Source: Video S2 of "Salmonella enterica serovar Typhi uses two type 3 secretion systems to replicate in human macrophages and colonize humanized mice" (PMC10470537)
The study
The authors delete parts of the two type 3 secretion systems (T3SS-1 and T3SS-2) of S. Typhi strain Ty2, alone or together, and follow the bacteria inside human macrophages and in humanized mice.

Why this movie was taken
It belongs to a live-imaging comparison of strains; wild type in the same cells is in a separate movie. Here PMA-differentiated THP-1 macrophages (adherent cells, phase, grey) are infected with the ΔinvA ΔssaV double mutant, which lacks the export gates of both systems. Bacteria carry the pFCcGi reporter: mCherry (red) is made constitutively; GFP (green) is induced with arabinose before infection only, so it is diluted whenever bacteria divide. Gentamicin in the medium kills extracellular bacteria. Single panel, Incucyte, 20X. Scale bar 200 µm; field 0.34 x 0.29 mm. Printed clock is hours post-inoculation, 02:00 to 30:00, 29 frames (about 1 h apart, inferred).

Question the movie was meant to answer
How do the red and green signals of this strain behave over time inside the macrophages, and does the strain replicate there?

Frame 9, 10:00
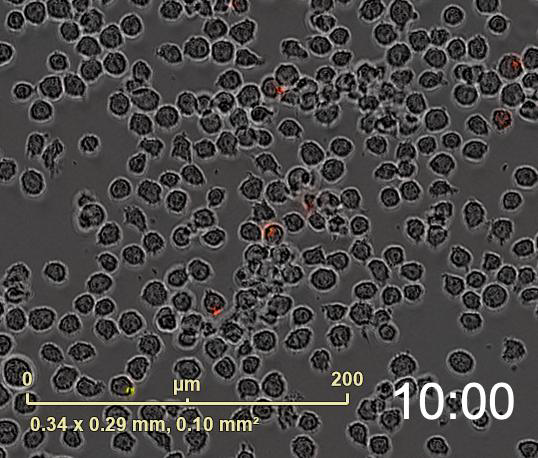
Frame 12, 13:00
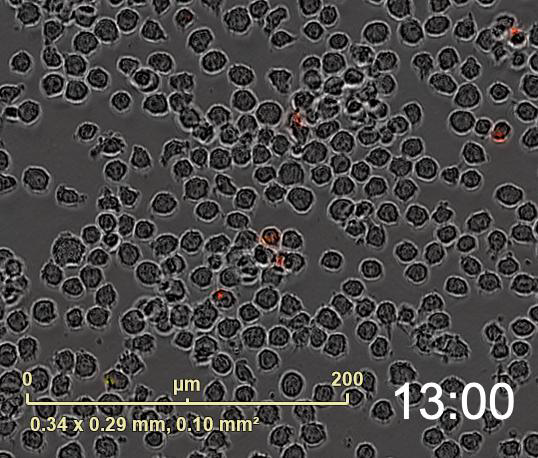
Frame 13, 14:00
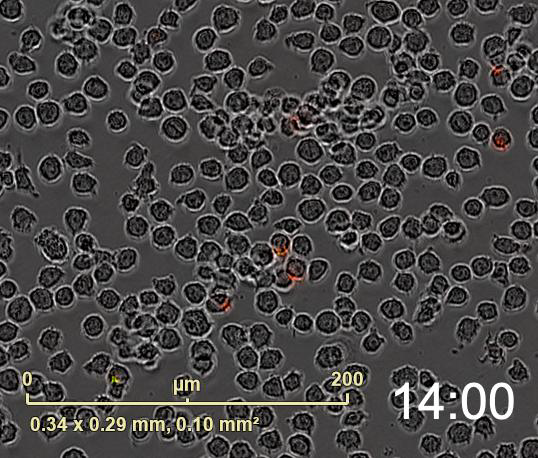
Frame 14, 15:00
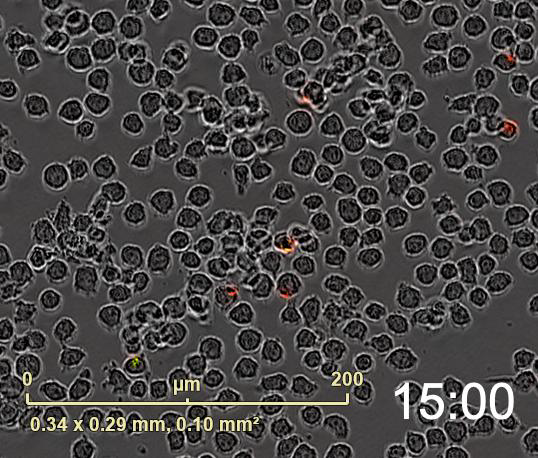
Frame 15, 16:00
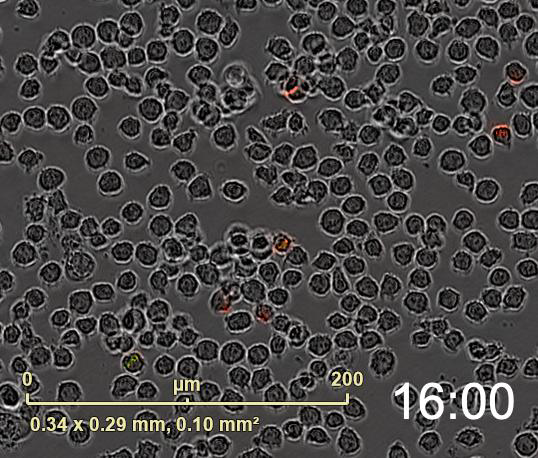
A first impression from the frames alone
One macrophage gains bacterial mCherry over about nine hours although the bacteria lack both T3SS export gates. Seen: summed mCherry in this host rises at most hourly steps from 09:00 to about fourfold by 18:00, without visible GFP, then stays above threefold at 19:00. An infected neighbour and the other sites stay roughly flat, and total mCherry in the field does not rise. Inference: a rare permissive macrophage, or a rare growing bacterial subset, supports slow growth without InvA or SsaV, hidden in population averages by non-growing sites. Fourfold would be about two doublings if mCherry tracked bacterial number. Alternatives are better focus, uptake of more bacteria or debris, or more mCherry per bacterium without division.

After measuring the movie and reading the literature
Red bacterial signal climbs in one macrophage
Among the tracked macrophages holding typhoid bacteria that lack both protein-injection machines, one of seven tracks showed a lasting rise in red bacterial signal, about 2.5- to 3.7-fold in nine to ten hours, probably but not provably because the bacteria multiplied.

Two things go against growth or cannot be tested. The reporter's own test of division, falling GFP relative to red, shows no fall in this host (0.160 to 0.142, p 0.75), though GFP was already near the floor. And bacteria cannot be counted in this compressed overlay.

What is seen is solid. Across the field the double mutant does not expand: total red falls to 0.62, against a 4.85-fold rise for wild type in THP-1 cells. One macrophage near the right edge departs from this. From 09:00 to 18:00 its red rises 3.7-fold, or 2.5-fold when three frames are averaged at each end. Three other infected sites stay at 0.79, 0.81 and 1.14. The gain of about 13k is 6 to 12 times the frame-to-frame noise of those sites. It is 1 of 7 tracks, and at most 6 independent sites. The early signal is unsteady: 5566 at 04:00, 3012 at 06:00.

Growth remains the best reading, at about 60%. In the wild-type movie 4 of 5 hand-followed hosts rise similarly, 0.09 to 0.16 doublings per hour against 0.17 here. That removes the support for calling this growth slow, but the comparison is unfair: this host was picked because it rose, and wild-type hosts start brighter. Brighter bacteria without division is the main rival; a straight line fits as well as an exponential. Uptake is less likely, since no nearby red object could pay for the gain. Whether the host or the bacteria are unusual is untested.

After 19:00 the compact host can no longer be identified and red lies across several cells. The regional total holds, rises to 27k, then falls to 11k. Rupture or transfer is inference, and nothing about later growth follows.

The event did not repeat in the mutant hMDM movie (0 of 7 tracks), but the criterion also missed rising wild-type hMDM hosts, so that negative is weak.

The source paper partly covers it. It reports 3-5-fold mean replication by GFP dilution, about 2.8-fold by CFU in Fig 2B, and a tail of bacteria per cell in Fig 1D, while the movie legend says the bacteria are not replicating. I found no description of a growing subset. The nearest paper shows S. Typhimurium lacking both systems growing in about 4% of human macrophages given glycerol and 10% of RAW cells. What is left is a single, probable S. Typhi example in THP-1 cells.

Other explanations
1. More mCherry per bacterium without division (about 20%). For: no counts, GFP/red flat, linear fit as good. Against: other sites do not brighten in the same frames.
2. Uptake of more bacteria or infected debris (about 10%). For: cells touch and red is passed between cells after 19:00; dim bacteria could be missed. Against: no separate red object nearby except the neighbour, whose loss is about 1-2k against a gain of about 13k; gradual rise.
3. Focus, rounding or display (about 8%). For: host is dim and diffuse at frames 7-8; early values swing 3.0-5.6k. Against: flat neighbours, no sharpness step, trend far above control noise.
4. Wild-type contaminant (about 2%). For: rate like WT. Against: none from this movie that is clean; regional red rises again to 27k at frame 21 before falling, so the aftermath does not exclude it.

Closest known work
PMC13349091 (passages opened), nearest: S. Typhimurium with both T3SSs disabled (prgH/ssaV), tracked live per cell, replicates in about 4% of hMDMs with glycerol and about 10% of RAW cells, some reaching WT levels; bulk CFU masked it. Same: rare growing hosts without T3SSs. Differs: serovar, gate gene, cells, nutrients. It postdates the source. Left as new: only that a similar single event may occur in S. Typhi in THP-1 cells.
PMC11150401 (passages opened): WT S. Typhi pFCcGi in THP-1, sorted into non-replicating, mixed and replicating hosts; no T3SS mutant in the passages read.
PMC10634361 (passages opened): review of S. Typhi SPI-2; no single-cell double-mutant growth in the passages read.
PMC10470537: source.

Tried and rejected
GFP dilution as support: dropped, ratio flat. '12-fold area': dropped, frame 8 is dim. '30 SD' against uninfected cells: replaced by infected-site noise. 'Near wild-type rate' from one WT host: replaced by five, and kept only as a comparison. 'Dispersed bacteria stop growing': dropped, regional red first rises to 27k and field signal declines overall. Clipping, saturation, sharpness: no explanation. Automatic WT tracking fragments, so WT hosts were chained by hand and identity in crowded areas is uncertain.

